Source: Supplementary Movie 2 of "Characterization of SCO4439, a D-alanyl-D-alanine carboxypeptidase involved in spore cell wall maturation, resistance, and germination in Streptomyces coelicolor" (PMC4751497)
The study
The authors study SCO4439, a predicted D-alanyl-D-alanine carboxypeptidase (an enzyme that removes the last D-alanine from cell wall precursors) in the filamentous bacterium Streptomyces coelicolor. They disrupt the gene and compare mutant, wild-type and complemented strains.

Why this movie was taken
It follows live germination of spores of the SCO4439::Tn5062 mutant, whose transposon insertion also removed most of the neighbouring gene SCO4440. Companion movies show the wild type and the complemented strains. Single panel, unstained, confocal microscope in interference contrast mode, so grey levels carry no fluorescent marker. Spores were first incubated on solid GYM medium for 6 h, then the sample was inverted into a dish and kept at 30 °C. The methods give one image every 10 min for 12 h, but this file has only 10 frames, so the interval between them is uncertain. No clock or scale bar is visible in the frames seen.

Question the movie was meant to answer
How do the size and shape of the spores, and the growth coming from them, change over time in this mutant?

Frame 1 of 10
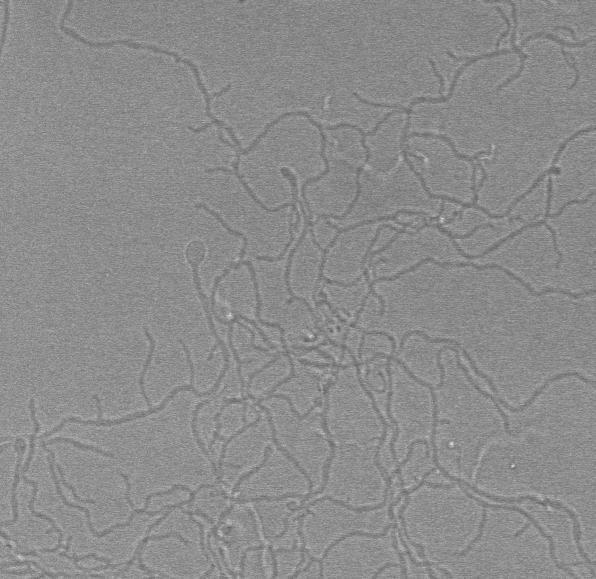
These Streptomyces coelicolor mutants have already left the spore stage and are growing as a young vegetative mycelium: long, curving hyphae with side branches cross one another around a crowded centre, where a few small round bodies are probably spores or spore remnants. Germination largely preceded this frame. In a liquid *S. coelicolor* culture, spores had only grown germ tubes by 5.5 h [PMC3767685], so so much branched growth straight after 6 h on GYM would be surprising; either this mutant germinated early or the file starts later.

A Streptomyces spore normally rehydrates, swells and pushes out one or more germ tubes. In this genus, DivIVA-organised complexes direct new peptidoglycan to the hyphal tip, while the older lateral wall stays fairly rigid; branches arise where new tips are established along that wall. The many short laterals here fit that mode of growth. D,D-carboxypeptidases trim the terminal D-alanine from peptide stems, limiting the pentapeptides available as donors for crosslinking. Losing SCO4439 could thus alter how the wall matures and holds its shape under turgor, though the loss of most of SCO4440 complicates attribution.

Most hyphae look narrow and fairly even, but one ends in a round, balloon-like body several times its width. This is probably a greatly enlarged spore still attached to its germ tube, since notable spore swelling during germination is reported for this mutant [PMC12402492], but a tip that lost polarity and ballooned would look the same.

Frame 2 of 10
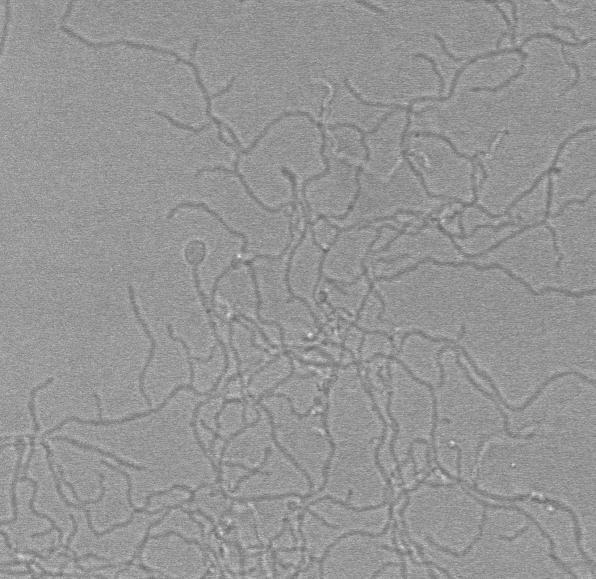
The mycelium is extending at its tips while its older walls hold their shape. Established hyphae keep the same bends and junctions, whereas many side branches have lengthened: the long lateral on the left margin reached further into open medium, and others near the top and centre extended and curved. A few new short laterals have appeared on previously bare stretches of wall, including one on the long upper-left hypha. This supports wall insertion at tips plus the founding of new ones, so losing SCO4439, with most of SCO4440, has not abolished polarised growth here.

The balloon-like body stayed in place, widened slightly, by about a tenth, and produced no visible outgrowth, while tips around it advanced. Its rim moved outward all round rather than at one point, so its wall seems to be yielding or growing without a polarity site. Its hypha remains active, because a short lateral below it lengthened toward a neighbouring branch. That argues against a tip currently extending, but fits either an enlarged spore that is still swelling or a tip that lost polarity.

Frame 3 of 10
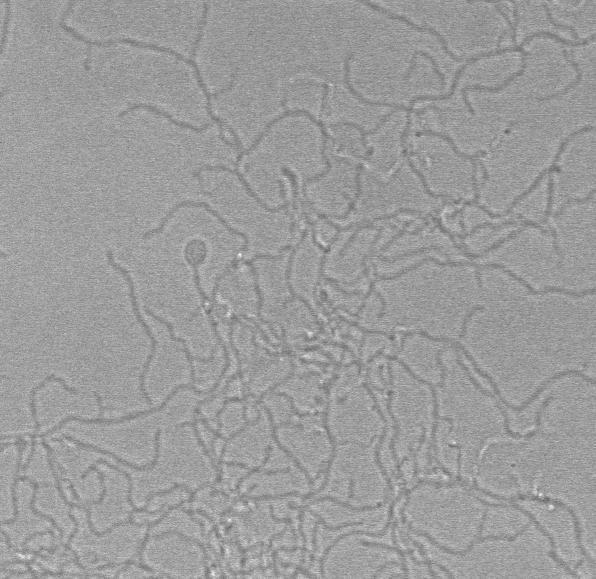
The mycelium keeps spreading by tip extension, but its tips advance at unequal rates. A hypha entering from the top edge grew more than twice as far as the long left lateral, while several central branches gained little. In filamentous bacteria generally, extension rate can depend on how much cytoplasm supplies a tip; the fast hypha's base lies out of view, so whether better supply explains its lead is a guess.

Tips also change direction as they grow. One lower-left branch turned sharply into open space, and the new length kept that curve at an even, narrow width. Uneven wall insertion around the apex or contact with the substrate could steer it; the frames cannot separate these. New laterals emerged from older wall, including one just behind the bend of the upper-left hypha and another on a long right-hand hypha.

The balloon-like body widened a little again, and is now roughly a fifth wider than in frame 1, without bursting or sprouting, so its wall is still containing turgor as it gives way slowly. No other hypha clearly swelled, which suggests that any shape defect here is local rather than general.

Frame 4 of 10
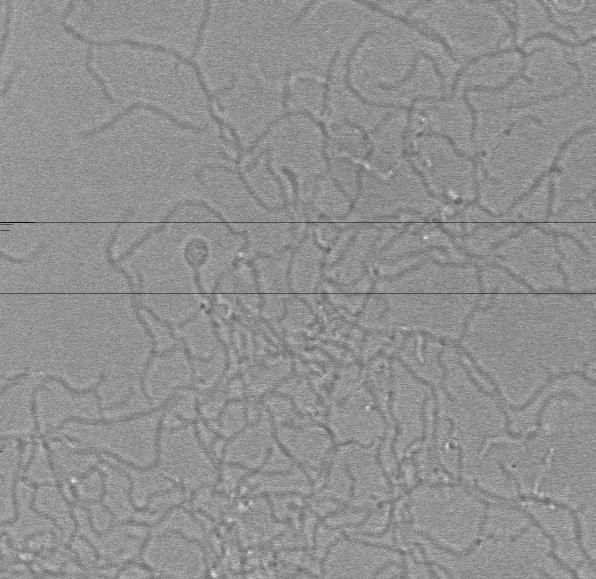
The mycelium is filling the gaps between its hyphae by tip extension and new branching. At the upper left, a short lateral and a much longer one advanced by similar amounts, as did several other outer tips. The visible length of a branch therefore does not set its speed here; rates probably vary with each tip's local supply and stage.

The left lateral grew past its old tip and curved inward, while the neighbouring arching hypha grew down to meet or cross its wall. Both kept growing at an even width, and nothing here shows fusion. The branch beside the balloon has reached the left lateral's older wall, and a short segment now lies parallel to that wall just ahead of the contact. It is probably the same tip, turned to run alongside, although a new branch would look similar. A hypha near the top kept curling into a hook, which suggests a lasting asymmetry in wall insertion at its apex or steering by the surface.

The balloon-like body widened slightly again and did not sprout; the change is small enough that focus could contribute, but it continues the earlier trend. The mutant's polarised growth thus continues around one local, slow swelling.

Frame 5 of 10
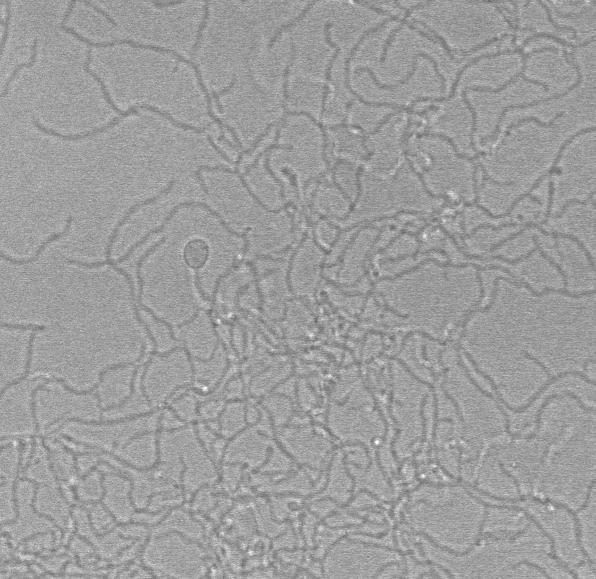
The mutant hyphae keep extending at their tips and branching from older wall, so the colony is becoming a denser mesh. The arching hypha now appears to continue beyond the left lateral into open medium. This favours crossing over fusion, although a new branch at the contact would look similar. The segment beside the left lateral has grown into a long, narrow hypha that joins smoothly with the branch that met this wall, runs parallel to the lateral and then turns away. The simplest reading is one tip that was deflected by an older wall and kept growing, rather than a new polarity site. At the upper left, the shorter lateral reached its neighbour while that neighbour's free tip kept advancing in a broad curve, so contact along its older wall did not stop apical growth.

The balloon-like body is now about a third wider than in frame 1 and still has no outgrowth. Its crisper rim may reflect sharper focus, but focus alone would not explain widening from frame to frame while the hyphae keep their width. A cell that expands without founding a tip has probably lost, or never set up, polarity; whether it began as a spore or a failed tip remains open.

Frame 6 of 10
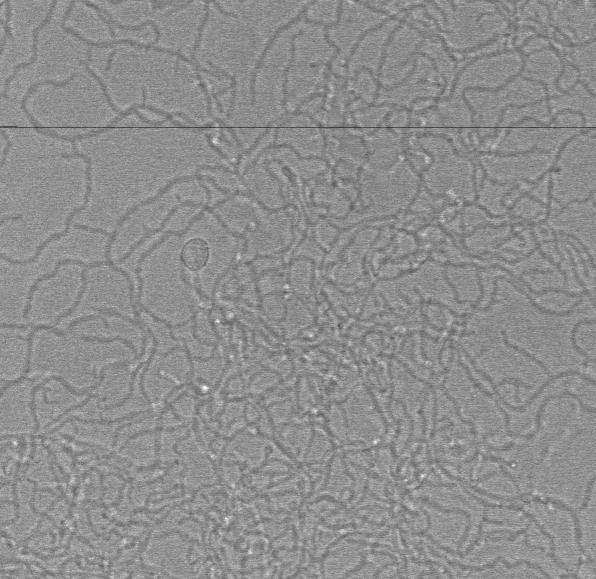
The mutant mycelium is filling open medium by tip extension together with renewed branching, so each hypha adds growing tips as well as length. The hypha entering from the left edge advanced far toward the upper-left hypha, whose own free tip swept into a broad hook. That hooked hypha also put out a short lateral facing the newcomer. The growth beyond the left lateral's wall lengthened and now carries a downward branch of its own, so a recently built wall has already founded a new polarity site. The left lateral and the branch beside the balloon both reached older hyphae; these look like contacts or crossings, since nothing shows fusion.

The balloon-like body made its largest step in width yet, more than a tenth in this one interval, and is now about 40–50% wider than in frame 1, roughly three times the volume if it is rounded in depth too. Its interior is suddenly close to the background, which may mean thinner contents, but a focus shift could mimic that part. It has not sprouted. A short new hypha, however, now lies beside its stalk and reaches up to its base, probably a lateral of the hypha that carries it, so that hypha can still found tips. The other hyphae keep their even width.

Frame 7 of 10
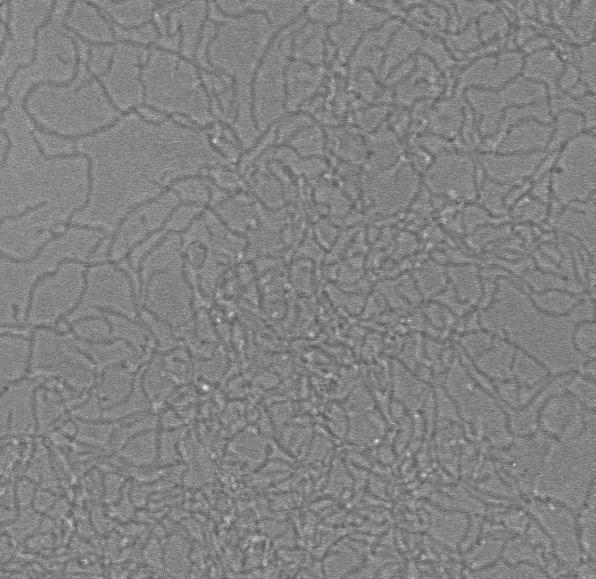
The balloon-like body has lost its volume: the taut, round cell of the last frame is now a narrower, irregular loop at the end of the same hypha. Its wall or membrane probably failed or leaked, releasing turgor, so the envelope collapsed after steady widening. The failure itself fell between frames and no spilled contents are visible. Its cause is not shown. Weak crosslinking is not the obvious one, because this mutant's peptidoglycan is reported to carry more crosslinks, not fewer [PMC12402492]; thinning or uneven wall in an overstretched cell is a guess. The new hypha beside the stalk has meanwhile grown up past the side of the remnant, so the hypha around the failure still has turgor and a working tip.

The failure stayed local elsewhere too. The hooked hypha's free tip curled on to meet the upper-left hypha, while the left-edge newcomer turned and reached the hook's older wall. Above the balloon, a lateral crossed from one arching hypha to the next and seems to emerge on its far side, and a second short stub entered open medium close by.

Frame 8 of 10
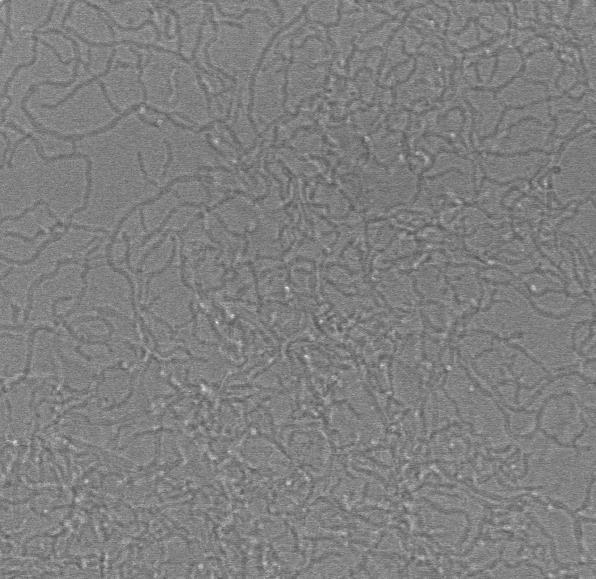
The mycelium is now gaining tips quickly, and some lie very close together. Above the balloon's site, the two short stubs on the arching hypha have lengthened into two narrow arms that face the open medium. The left arm lines up with the lateral that had just reached the arching hypha from below, so it may be that tip growing on after a crossing; the other is probably a separate new branch. They look like a fork, but two neighbouring tips explain them better than one tip that split. In *S. coelicolor*, most lateral branches trace back to a DivIVA focus left behind by an earlier tip [PMC3297577], but nothing here shows that step. Other laterals have appeared on nearby older walls. At the upper left, a branch that came down from the long upper-left hypha and crossed an older lateral has advanced far into the space enclosed by the hook.

The collapsed loop can no longer be made out. The remnant may have shrunk or be masked, because hyphae now cross its place and the crowded centre looks softer. The new hypha beside it is clearly traceable and continues past the remnant's position. Surrounding hyphae kept their even width and grew on, so the failure still has not spread visibly.

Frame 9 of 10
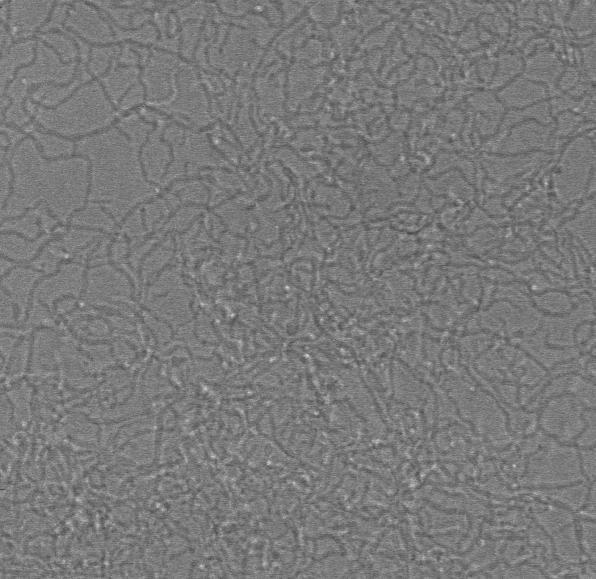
The mycelium is shifting from spreading outward to filling in, as young tips reach older hyphae and close off the remaining open medium. Both arms above the former balloon lengthened toward the upper-left hypha and its short laterals, and now almost enclose a small space there, so each arm probably carries its own working tip. The branch inside the hook crossed the enclosed space to the opposite wall and seems to have curled back alongside it, which suggests that nearby hyphae can deflect a tip without stopping it. A short spur, probably a new branch, appeared on the upper-left hypha, and a left-edge tip ran on into open medium.

In the crowded centre, a lens-shaped loop became distinct, but its outline is narrow like the surrounding hyphae, so crossing branches or changed focus explain it better than a second swelling. The collapsed body has not reappeared and no new balloon is evident, so polarised growth still dominates despite the mutation.

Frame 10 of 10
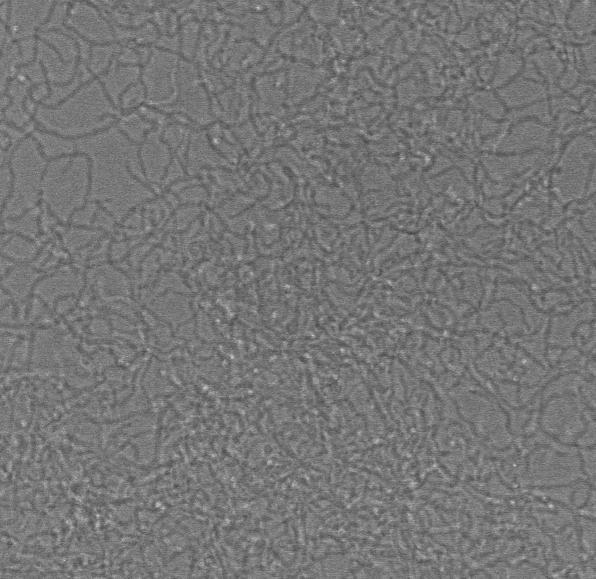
The mutant mycelium is still infilling: tips and new laterals are dividing the remaining open medium into smaller compartments. At the upper left, a narrow hypha now spans the gap beneath the left-edge hypha that had bridged to the hook, closing a loop where frame 9 showed open medium. Nearby, another short lateral reaches into the adjoining space, and several short branches curve into small closed loops against older wall. The long parent hyphae barely moved, as expected if wall growth stays at tips and mature lateral wall is largely inert.

The crowded centre has become a finer, more tangled mesh in which few hyphae can be followed. Continued branching and stacking in depth probably cause this, although defocus may contribute.

No new balloon or rupture is evident, but small swellings could hide in that mesh. Loss of SCO4439 and most of SCO4440 therefore leaves polarised growth and branching working. The single swelling and collapse shows that one rounded cell here failed to hold its volume; linking that to either gene needs counts across strains, and early spore swelling was not captured here.

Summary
*Streptomyces* hyphae grow by inserting new peptidoglycan at their tips, while older wall stays nearly inert but can found new tips. The mutant did this throughout. In frame 1 it was already a young branched mycelium. Over frames 2–6, tips extended into open medium and laterals arose from older wall, so tips and length multiplied together. From frames 7–10, infilling increasingly dominated, and by frame 10 the centre was a dense mesh. Narrow hyphae kept an even width wherever they could be traced.

One balloon-like body at a hyphal end behaved differently. It widened in every interval from frame 1 to frame 6, by 40–50% in all, which is roughly a threefold volume if it is rounded in depth. Its interior paled only in frame 6, where focus may contribute. It collapsed to a narrower, irregular loop between frames 6 and 7 and was not traceable by frame 8, probably through loss of turgor. A new hypha beside its stalk, first visible in frame 6, grew on past the remnant.

Hours cannot be assigned. Ten frames spread over 12 h would be about 80 min apart. Outer tips here advance roughly 5–10 times further per frame than germ tubes in the complemented movie, with hyphae of similar apparent width, so the interval is probably well above 10 min, unless growth rates differ greatly.

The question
The movie answers this partly. It shows growth after germination clearly: polarised extension and branching in frames 1–6, then infilling in frames 7–10. It does not show how ungerminated spores change in size and shape, because germination was largely over by frame 1. The only measurable round cell enlarged through frame 6 and collapsed by frame 7. An enlarged spore on its germ tube is the likelier identity, since this mutant is reported to swell notably at germination [PMC12402492], but a ballooned tip is not excluded.

The companion movies help, with few cells each. The wild-type spore and the complemented spores stayed small while they put out narrow germ tubes, and none ballooned; those movies, however, cover an earlier stage. The strain carrying the altered SCO4439* gene shows a similar round body on a stalk, which collapses to a faint empty outline between its frames 6 and 7. This repeats the collapse without functional proof. One cell per movie cannot give a frequency or separate SCO4439 from SCO4440.

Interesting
1. The balloon swelled steadily and collapsed without sprouting. The tempting explanation, poor crosslinking, fits badly: the mutant is reported to have more 4-3 crosslinked dimers, and restoring SCO4440, rather than SCO4439 alone, lowered them [PMC12402492]. A wall that is crosslinked at the wrong time or place, or expanded without polarity until too thin, is a guess. I am confident of the swelling and collapse, but not of the cause. Fluorescent D-amino acids, propidium iodide and osmotic support, with counts across strains, would test this.

2. The collapse stayed local: a hypha beside the balloon's stalk lengthened across the very interval in which the balloon failed. A cross-wall or membrane barrier may have sealed off the damage. Confidence is moderate for the survival and low for the barrier, since the exact junction is unclear. Membrane dye with cytoplasmic GFP, or laser puncture of single balloons, would show whether contents drain.

3. Many tips curl into hooks and loops, and some turn alongside or apparently cross older hyphae; one met an older wall, ran parallel to it and then left it. Lasting asymmetry in apical wall insertion or steering by the surface could explain this. The curving is clear; whether it is mutant-specific is unknown. Measuring curvature across strains and substrates, with DivIVA-GFP, would separate these.

